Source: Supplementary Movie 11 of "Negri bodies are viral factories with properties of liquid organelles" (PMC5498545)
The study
The authors film fluorescently labelled rabies virus inclusions in living cells to learn their physical nature and how they behave over time. They also use a minimal system, without virus, in which only two viral proteins are made: the nucleoprotein N and the phosphoprotein P. Making N and P together was already known to give cytoplasmic inclusions.

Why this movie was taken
It follows the minimal system alone. BSR-T7/5 cells (a hamster BHK-21 clone making T7 RNA polymerase) were co-transfected with plasmids for N and for P fused to mCherry, and imaged about 24 h later. There is no infection and no other viral protein. The single greyscale panel is taken to show P-mCherry; N is not labelled. Scale bar 5 µm. The printed clock runs from 0 to 5 min; about 301 distinct frames suggests roughly 1 s per frame. The microscope used for this movie is not clearly stated.

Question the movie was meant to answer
Over several minutes, how does an inclusion made with only N and P behave, and is there any exchange of visible fluorescent material with its surroundings?

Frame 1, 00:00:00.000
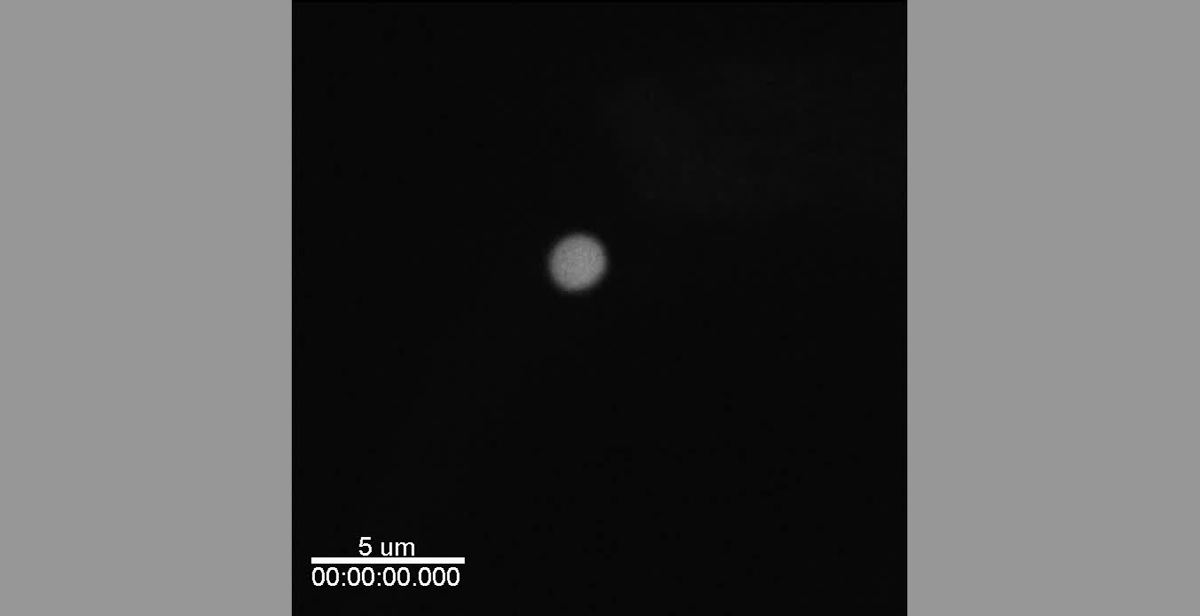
Two viral proteins, N and P-mCherry, have gathered in a hamster cell's cytoplasm into a single compact inclusion, with no virus present. In infected cells, N coats the viral RNA, and P bridges the polymerase to that N-RNA template and also chaperones newly made, RNA-free N. P is a dimer with long disordered stretches and separate N-binding sites, and N made without virus binds cellular RNA; mutating N's RNA-contacting arginines can abolish these condensates [PMC9767369]. Many weak contacts could therefore hold a dense phase together without a membrane, though one image cannot prove this.

The inclusion is nearly circular, about 1.9 µm across, with a smooth outline, as expected if surface tension rounds a liquid body; a solid aggregate could also be round, so shape changes and recovery will be the better test. P-mCherry fills it fairly evenly, with no hollow core or bright shell.

The faint signal around it outlines the cell. A brighter haze with a sharp edge and a dark hole is perhaps the nucleus or a thicker part of the cell body. A dimmer band of cytoplasm borders it and curves away as a process about 2.5–3 µm wide, and the inclusion sits at the mouth of that process. Dilute P-mCherry probably gives this signal, only a few percent of the inclusion's. No smaller P-containing bodies are visible nearby. N is unlabelled, so its behaviour can only be inferred.

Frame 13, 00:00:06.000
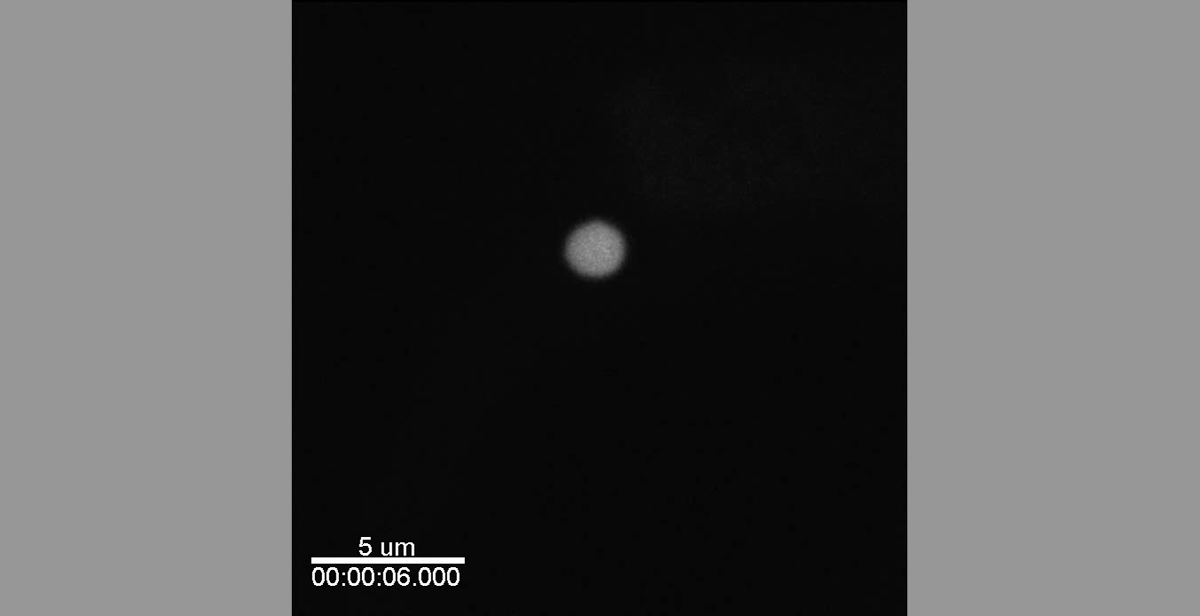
The N–P inclusion is mobile in the cytoplasm: it travels about 0.7 µm in 6 s, slowly at first and mostly in the last three seconds. The faint cellular haze beside it keeps its place, so the inclusion is moving relative to its surroundings and this is not simply stage drift. It is therefore not firmly anchored.

Passive diffusion of a body almost 2 µm wide is usually strongly limited by the crowded cytoplasm and cytoskeletal mesh. Active stirring, such as motor-driven organelles or actomyosin pushing on it, probably contributes, but such a short track cannot separate this from directed transport or a large random step.

The inclusion stays compact, smooth and nearly round as it moves, with P-mCherry still even throughout. The slight differences in outline are within frame-to-frame variation, so they do not yet show liquid-like deformation. No P-containing material visibly leaves or joins it; molecular exchange would not show here without bleaching.

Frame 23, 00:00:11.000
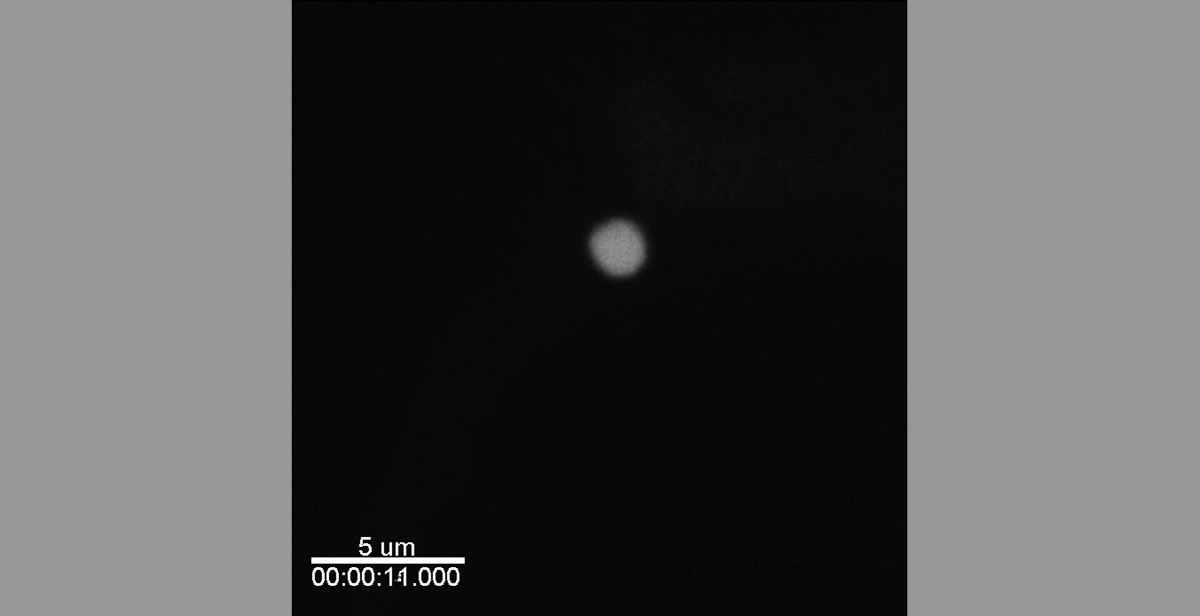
The N–P inclusion is still being jostled through the cytoplasm and reverses course: it drifts back 0.2–0.3 µm over the first 2 s, then covers roughly 0.8 µm the other way in the next 2 s, of which nearly 0.7 µm comes in the single second between 9 and 10 s, and then slows. The cellular haze keeps its place through this jump, so the inclusion itself is moving. The reversal weakens the idea of steady one-way transport, although opposing motors could also produce it. A step of about 0.7 µm in one second, against a few tenths at most in the seconds before it, seems large for thermal motion of so big a body in crowded cytoplasm, so active stirring remains my best guess.

The inclusion's outline now varies more: it is slightly flattened along its travel at the turn, and at 10–11 s, just after the jump, it is a little skewed, with a flatter side and a slightly pointed trailing end. Soft material dragged past or pushed by its surroundings would do this, but the change is under about 10%, and movement during the exposure could add to it, so deformability is only suggested. P-mCherry stays even inside, and no visible P-containing material joins or leaves.

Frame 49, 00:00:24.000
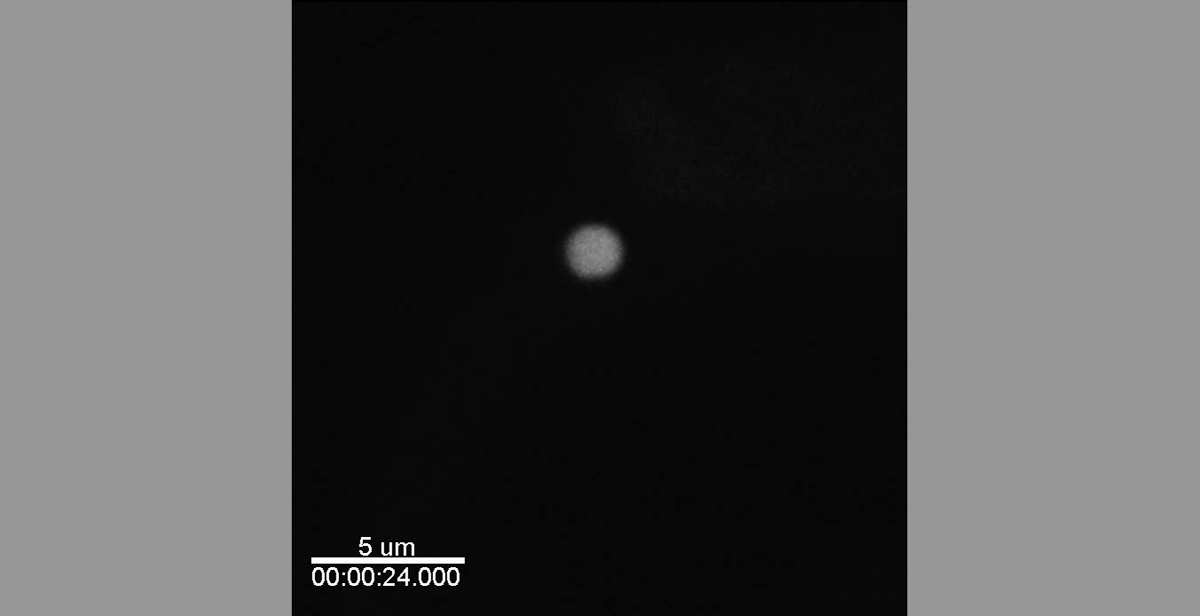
The N–P inclusion is behaving more like soft, rounding material. The skewed outline at 11 s is nearly circular by about 16 s, then becomes oblate, roughly 10% longer along its direction of drift at 18–22 s, and is close to circular again by 24 s. It drifts only about 0.1 µm/s at 18–20 s, so slow scanning is now a weaker explanation for the distortion. Local pushes probably deform the inclusion and surface tension restores the sphere within seconds. A soft elastic body could also spring back, and rotation of a slightly uneven body could mimic this, so liquidity is supported but not shown.

The inclusion drifts about 0.8 µm over 13 s, much more slowly than its earlier burst, with a sideways shift of about 0.3 µm between 20 and 22 s, which fits intermittent jostling. Its slightly smaller profile at the end probably reflects a shift in focus. P-mCherry stays even inside, and no visible P-containing material enters or leaves.

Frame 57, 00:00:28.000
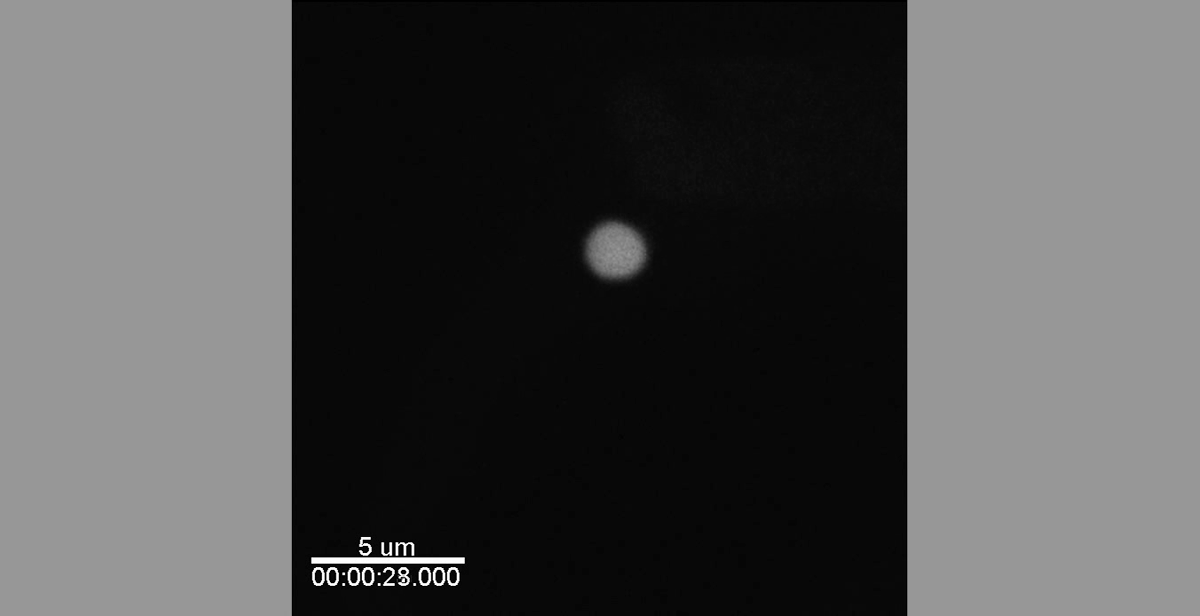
The N–P inclusion keeps travelling as one body, now more steadily: it moves about 0.35 µm in each 2 s, roughly 0.7 µm in all, while the faint cellular haze stays still. This run at nearly 0.2 µm/s is faster than its recent average but slower than the earlier burst. Cytoplasmic flow or pushing by the cytoskeleton or organelles could sustain it for a few seconds, but the frames do not show which. It carries the inclusion back toward the haze, that is, from the mouth of the process toward the cell body.

The inclusion's profile widens by a little under 10% and its signal recovers slightly, with no visible P-containing body joining it, which supports the earlier guess of a focus shift rather than loss and regain of protein. By 28 s its side facing the haze is slightly flatter, perhaps where it meets resistance, but the distortion is close to frame-to-frame variation and so is weak evidence for softness. P-mCherry remains even inside, and no visible material is shed.

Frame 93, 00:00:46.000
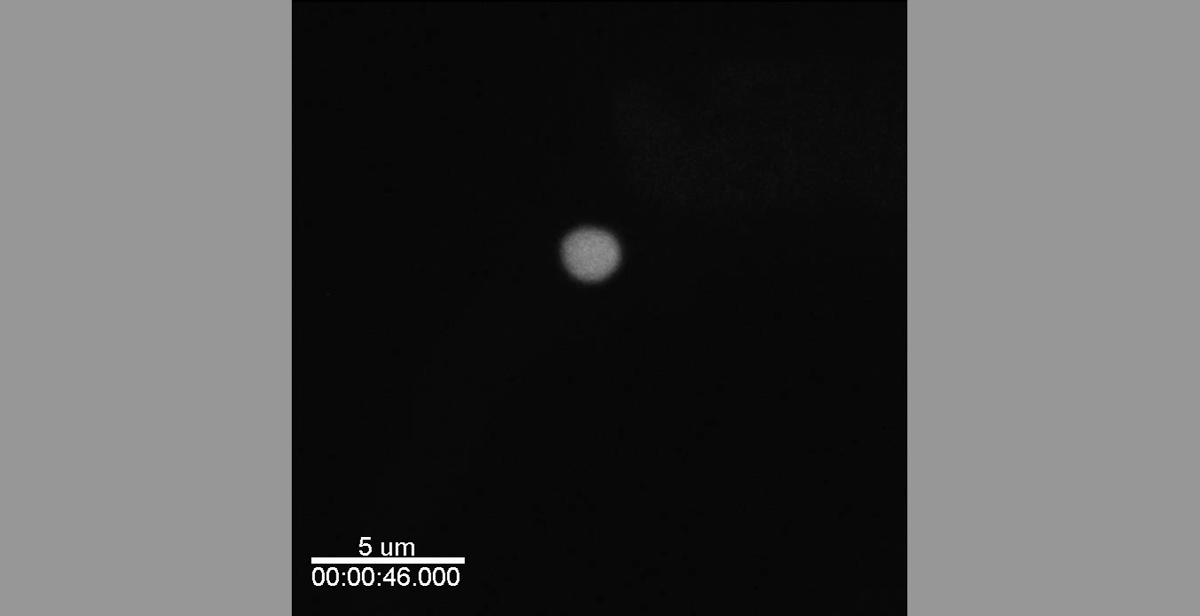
The N–P inclusion is flattened on one side and then recovers, a clear sign that something presses on it. It moves about 0.3 µm by 31 s and nearly stalls until 37 s. During the stall its side facing the haze flattens, and at 37–38 s that side is a broad flat face, the body being about 15% longer than wide. Any hollow in the face is too shallow to separate from noise. By 40 s the face has become a skewed shoulder, and by 43 s the outline is smooth and convex again, though still slightly broader than tall at 46 s.

The face lies toward the sharp edge of the haze, only about half a micron away, so the bright compartment itself, perhaps the nucleus, or something between the two, such as an organelle or cytoskeletal bundle, probably pressed on it. Surface tension could then have smoothed the surface within about 6 s. A soft elastic gel could also rebound, and an uneven solid could turn its flat side away, so this favours a liquid without proving it.

As the face fades, the inclusion drifts about 1 µm sideways in 9 s, fastest at first, as if freed from an obstacle. No P-containing piece visibly leaves or joins.

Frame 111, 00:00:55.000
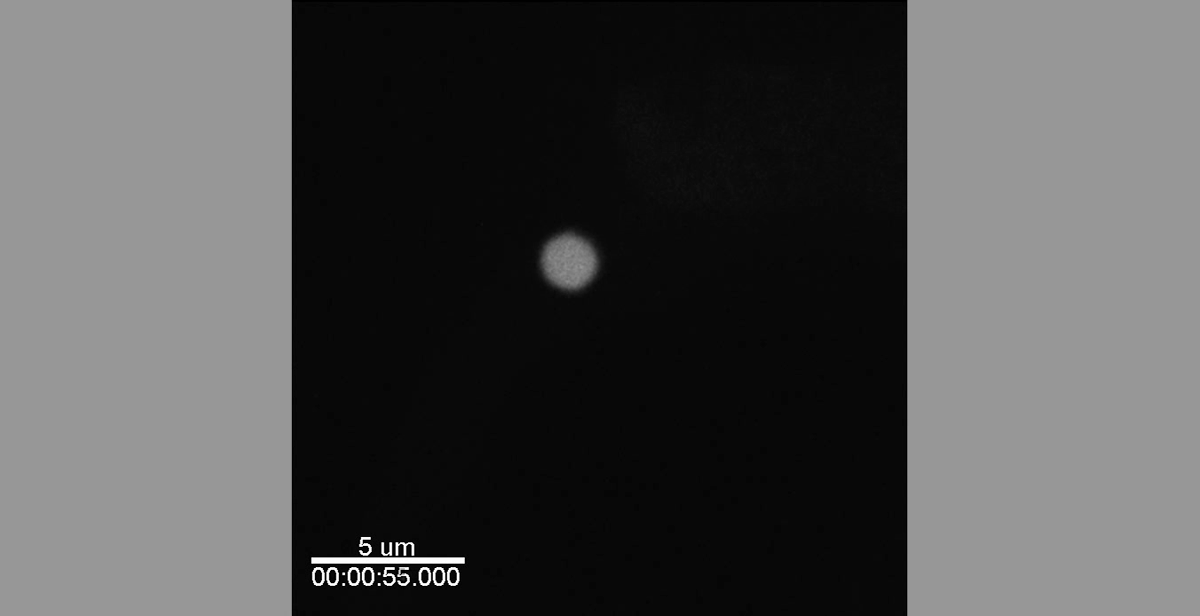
The N–P inclusion goes through a second cycle of distortion and rounding. After moving about 0.25 µm by 48 s, it nearly stalls until 52 s, and its side facing the haze again forms a flat, slightly angular shoulder, clearest at 48–49 s. By 52 s this has softened into a slightly broad, oblate outline, and by 55 s the inclusion is almost perfectly circular. Flattening again on the same side during a stall fits contact with an unlabelled neighbour better than random tumbling of an uneven solid, though it does not exclude an elastic gel.

Rounding takes about 4–6 s. If surface tension drives it, a 2 µm droplet relaxing this slowly is probably much more viscous than water, but the neighbour may also be withdrawing gradually, so this is an upper limit.

As the inclusion rounds, it drifts about 0.45 µm away from the haze in 3 s, probably as the contact is released. P-mCherry stays even inside, and no P-containing material visibly leaves or joins.

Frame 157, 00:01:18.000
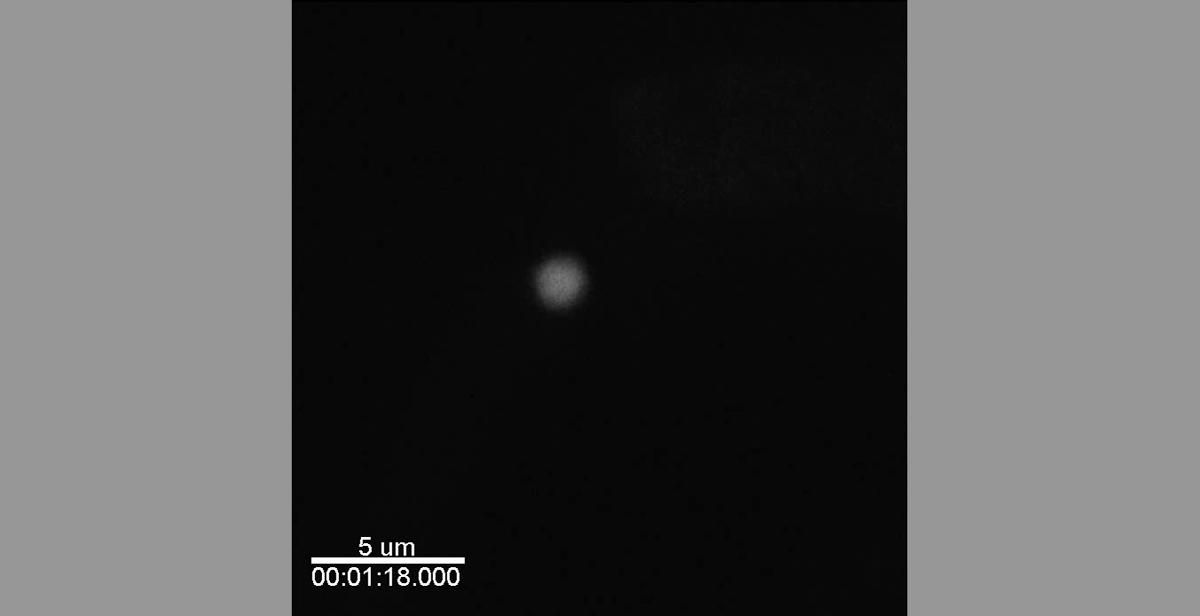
The N–P inclusion is first jostled within a small region, then seems to leave the focal plane. From 55 to 70 s it shifts back and forth about 0.3–0.5 µm with little net travel, as if loosely caged by cytoskeleton or organelles and pushed from changing sides. It then moves about 0.9 µm away from the haze in 8 s, perhaps through a gap in that cage.

The inclusion stays nearly circular for most of this, apart from a brief slanted oval, about 12% longer than wide, at 71–72 s as it sets off, which is gone within 2–3 s. This fits a droplet resting at its minimum-surface shape when nothing presses on it and yielding slightly when pushed, but an elastic sphere would look the same.

Between 74 and 78 s its P-mCherry signal dims by about a fifth and its profile narrows by nearly as much, with a blurred edge. Vertical movement relative to the focal plane explains all three changes best. Bleaching alone would not shrink or blur it, and dissolving this fast is unlikely, with no visible rise in P-mCherry around it. A focus shift of the microscope remains possible; recovery would rule out protein loss.

A very faint speck shows at 63–70 s about 14 µm away, beyond this cell's visible outline, so it is not shed material.

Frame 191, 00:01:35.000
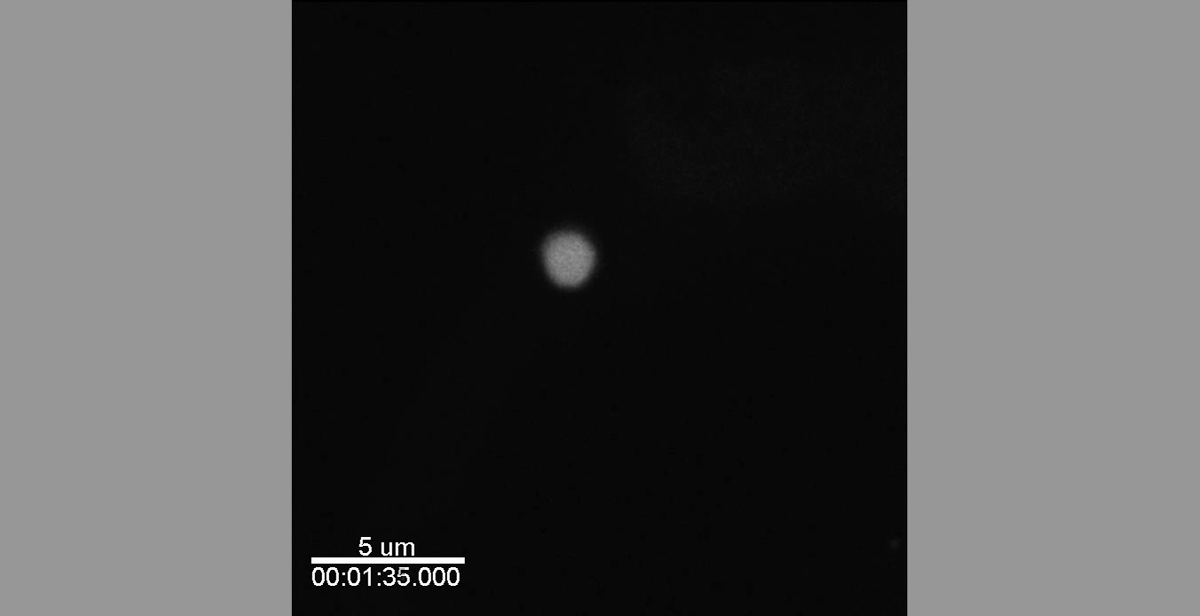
The N–P inclusion comes back into focus with its P-mCherry intact, so the earlier dimming was a focus change, not protein loss. The signal rises slightly by 81 s, fades again at 84–86 s, then climbs to a bright, sharp-edged disc about 1.8–1.9 µm across at 94–95 s. This up-and-down course fits the inclusion bobbing vertically, although focus drift could contribute. Neither bleaching nor steady dissolution would reverse like this.

The inclusion also works its way about 0.8 µm toward the haze in uneven steps: it pauses at 84–86 s and shifts sideways by about 0.3 µm between 90 and 92 s, as expected from continued jostling in a crowded cytoplasm.

Once sharp, the inclusion is slightly egg-shaped, with a flattened shoulder on its leading side. Pressure from an unlabelled neighbour could do this; only subsequent rounding would support softness. No P-containing material visibly joins or leaves. The very faint speck about 14 µm away is back from 93 s; it lies beyond this cell's visible outline, so it is probably debris or belongs to another cell.

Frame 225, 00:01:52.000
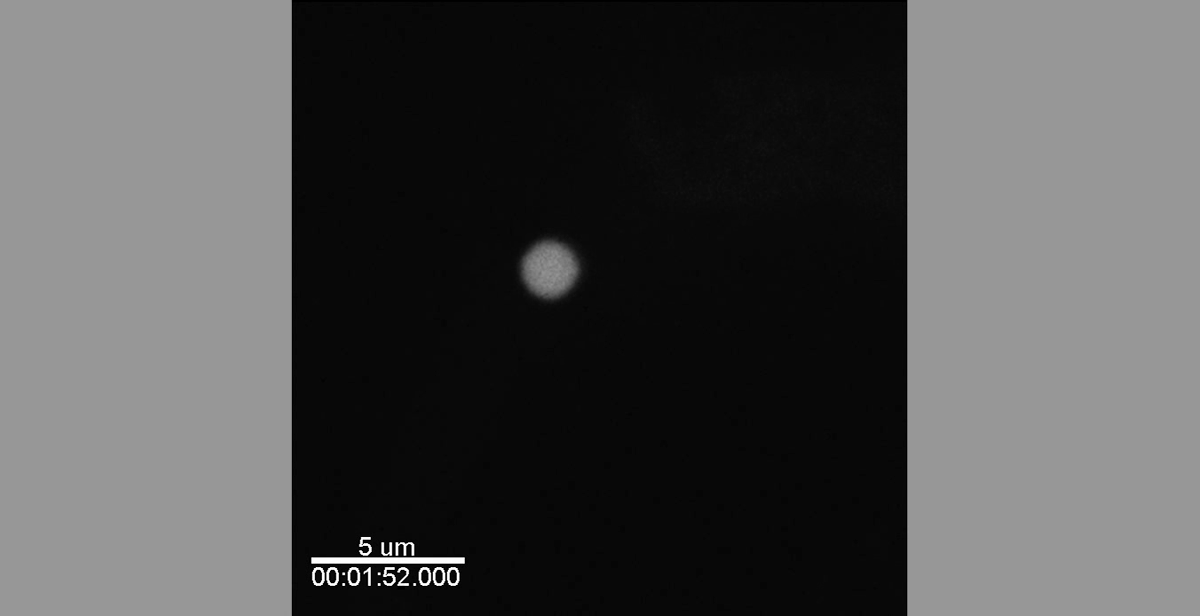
The N–P inclusion is squeezed a third time and rounds up again, the result needed to read the shoulder at 95 s as softness. By 98 s its side facing the haze is a distinct flat face, and at about 101 s that face still ends in a blunt corner. By 104 s the outline is nearly circular, and it stays so to 112 s apart from a slight, brief elongation near 109 s. Rounding therefore takes about 3–4 s, at the short end of the earlier estimate, so the material may be somewhat less viscous than that limit allowed. Repeated loading on the same side still fits an unlabelled neighbour, perhaps an organelle or cytoskeletal bundle. A soft gel could rebound too.

The inclusion shifts by only 0.1–0.4 µm at a time, ending about 0.7 µm from its start. Its profile shrinks to about 1.7 µm while flattened, then returns to 1.9 µm with no P-containing body joining or leaving, so compression out of plane or a focus shift is likelier than a change in protein content.

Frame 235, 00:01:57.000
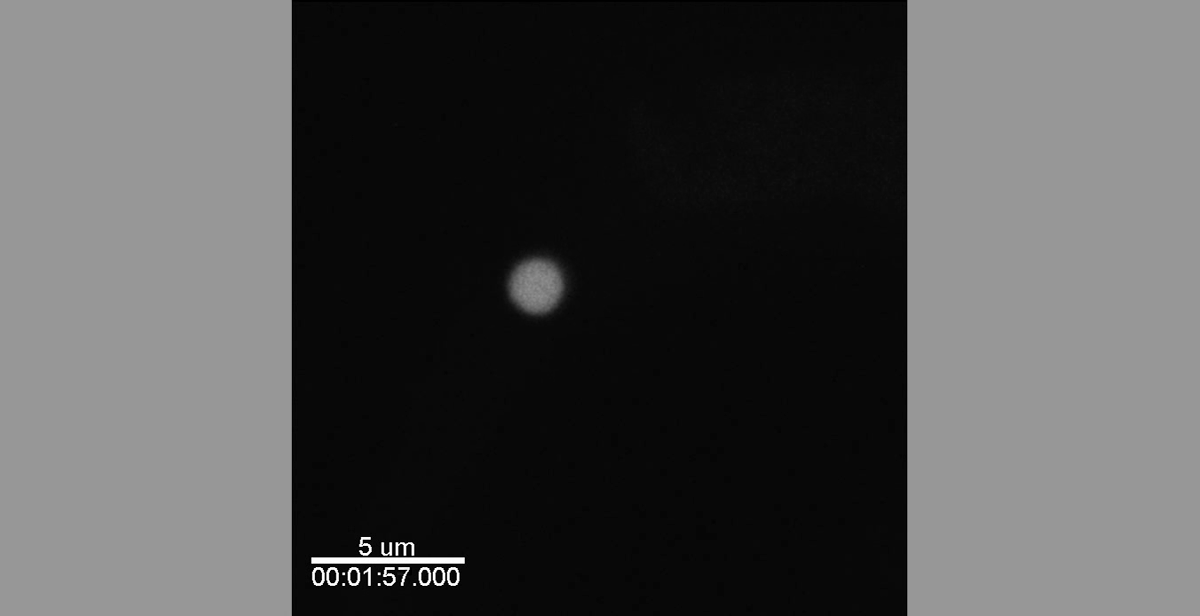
The N–P inclusion drifts again as one intact body, now away from the haze, back along part of the route it took toward it earlier. It moves only about 0.1 µm/s until 114 s, then roughly 0.15–0.2 µm/s, covering about 0.7 µm in 5 s while the haze stays put. A smooth start followed by a modest speed-up fits a gentle push or local cytoplasmic flow better than a sudden kick. Renewed travel after a period of squeezing also fits a droplet held loosely among obstacles, although none is visible.

No new notch or flat face forms. The slight elongation around 114–116 s, about 7%, is close to frame-to-frame variation, and the outline is nearly circular at 117 s. The inclusion has therefore kept its rounded form for over 10 s since the last squeeze, as either a liquid or a soft elastic body would. P-mCherry remains even, and no P-containing material visibly joins or leaves.

